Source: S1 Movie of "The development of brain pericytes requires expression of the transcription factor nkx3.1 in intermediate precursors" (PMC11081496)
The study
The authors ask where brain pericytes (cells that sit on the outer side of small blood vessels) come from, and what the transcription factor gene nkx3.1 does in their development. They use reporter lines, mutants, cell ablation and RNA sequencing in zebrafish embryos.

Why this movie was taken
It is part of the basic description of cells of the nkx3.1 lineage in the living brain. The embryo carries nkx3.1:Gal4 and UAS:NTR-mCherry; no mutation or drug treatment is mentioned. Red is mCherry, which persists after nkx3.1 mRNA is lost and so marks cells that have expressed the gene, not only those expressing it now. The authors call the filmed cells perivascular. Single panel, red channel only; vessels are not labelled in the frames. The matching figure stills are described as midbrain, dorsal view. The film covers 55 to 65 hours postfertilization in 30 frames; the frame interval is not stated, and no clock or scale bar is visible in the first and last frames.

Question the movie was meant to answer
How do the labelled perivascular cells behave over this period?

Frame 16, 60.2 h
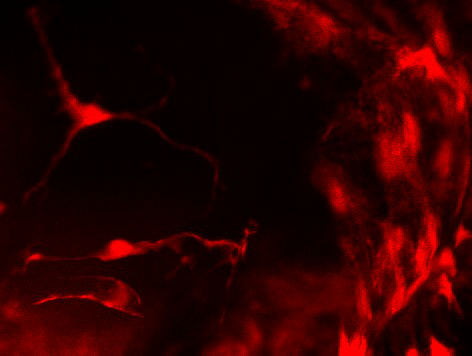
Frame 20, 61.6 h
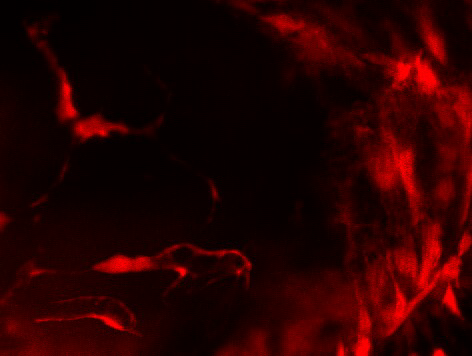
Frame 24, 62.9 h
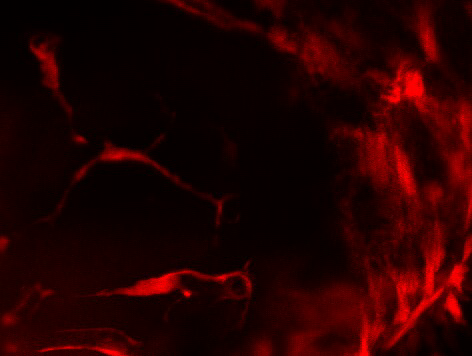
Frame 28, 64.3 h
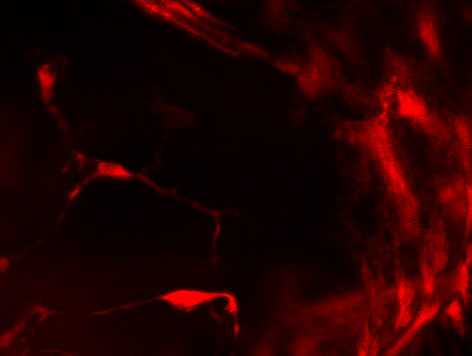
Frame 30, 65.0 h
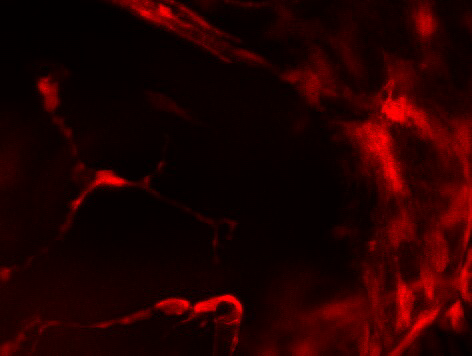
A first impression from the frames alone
A mural-like cell builds a knot ahead of itself, moves its soma to it, then divides there. Seen: a small bright spot beneath the leading strand at 60.2 h becomes a knot by 61.6 h and hardly moves while the soma advances to it. By 63.6 h the soma rests there as a compact bulge, and it is two bodies at 64.7-65.0 h. Known: zebrafish brain mural cells are reported to form scaffold-like nodes and relocate their bodies to them (PMC8537713). Inference: the node may mark both the parking place and the division site, which links translocation to local proliferation. One cell only, no nuclear or vessel marker.

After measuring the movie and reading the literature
Brain vessel-support cells shift, then divide
Two support cells in a zebrafish brain each shifted their body along their own arms, loosely towards a brighter spot, and then split in two, but the film cannot show that the spot decided where they stopped or divided.

The tests this claim most needs cannot be run here: volume data, labelled vessels and nuclei, and ablation of the knot. The film holds two dividing cells in one embryo.

The spindle-shaped, nkx3.1-lineage cell first creeps, then its body slides along its leading process, and in the last two frames it is two bodies. Soma-to-ring distance falls from 119 px at frame 20 to 33 px at frame 28, and a cleft appears at x=189-192. No frames are repeated.

The bright knot is real. It can be followed from frame 12, earlier than stated, and grows on the limb of a loop that hangs below the strand from the first frame. Its peak rises from 97 to about 248 while the leading strand dims, so this is not a gain effect.

The claim that the body parks at the knot fails in this cell (0 of 1). The body passes along the upper strand with the knot 5-11 px below. The knot loses half its contrast by frame 25, and the soma keeps approaching the ring through frames 26-28. Whether it divides there is open: the cleft is about 3 px from the last underside spot in raw coordinates, but about 20 px away if the knot's ring offset is carried forward.

The second cell partly favours the first reader, and I had first read it wrongly. It has a bright spot at a strand junction from frame 9. Its soma lies about 25-31 px away at frames 8-14, comes back to 9 px by frame 18, and splits within roughly 10 px of it at frame 20. But this spot sits at a standing junction beside the soma's own early position, so it was not clearly built ahead. Other spots in the film draw no soma.

So 2 of 2 dividing cells shift and then split, loosely near a brighter spot; a role for the spot is untested. My preferred reading is that the spots are parts of the cells' own processes at branch points, the knot partly revealed by tilt. That is inference.

The behaviour is not new. The source marks both cells' migration and division in Fig 1J-M without mentioning a knot. A review reports scaffold-like nodes in zebrafish brain mural cells, 90% relocating their bodies to them, with frequent simultaneous division. What could be new is only that the node sets the division site, and two loose matches do not show that.

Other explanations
1) Functional node that receives the soma and marks the division site (about 25%). For: the spot precedes arrival by about 1.5-4 h, image x nearly constant, both dividing cells split within about 3-20 px of a spot. Against: the spindle soma does not stop, its knot fades on arrival, its cleft match depends on the reference frame, the second cell's spot is at a standing junction beside its own early soma position rather than built ahead, and other bright spots draw no soma (right-branch spot, peak 128 at f19; leading-strand swellings at x about 124-150, f6-11, dissolve).
2) Separate cell or debris touching the strand (about 10%). For: discrete, own process, vessels unlabelled. Against: continuous with the soma front at f20 and f23 and with the loop earlier.
3) Pure focus or projection artefact (about 5%). For: drift, strand dimming and ring emergence in the same frames. Against: tracked with gradual change over f12-25.
4) Two bodies are a bent or pinched soma (low). Against: cleft in two frames; the source marks two cells at 65 hpf.

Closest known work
PMC8537713 (opened by keyword; a review citing its ref 12, whose original was not found in the open subset). Same: zebrafish brain mural cells form scaffold-like structures in extending processes; 90% relocate their bodies to this node; division 'frequently takes place simultaneously'. Differs: the review has one cell stay at the original position; here both spindle-cell bodies lie ahead of the old site (rear body x about 174 at f29 versus soma x about 104 at f12, in a drifting field). The second cell instead leaves one body near the junction while the other moves away. The passages do not name the node as the division plane; only that is left as possibly new, and it is not shown here.
PMC11081496 (source, opened): same cells, migration and division; no node.
PMC7644104 (opened by keyword): nkx3.1 NTR-mCherry trunk perivascular fibroblasts, divisions and pericyte conversion; no node in the passages read.
PMC4289176 (abstract only): leading-process actomyosin before nucleokinesis in neurons; analogy only.

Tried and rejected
My first reading that the second cell had no preceding spot: wrong, corrected by a check (junction spot f9-17). Global brightness change: rejected, the strand dims while the knot brightens. Repeated frames: none. Raw coordinates as proof of a stationary knot: not accepted, the field sinks non-rigidly. Automatic spot tracking after f25 jumped to soma or cleft and was discarded. Micrometre scale not used because figure panels and movie may differ in scaling. No chance-level test of spot-to-cleft distance was run: with two divisions it would have no power. Searches found no paper naming nodes as division sites.

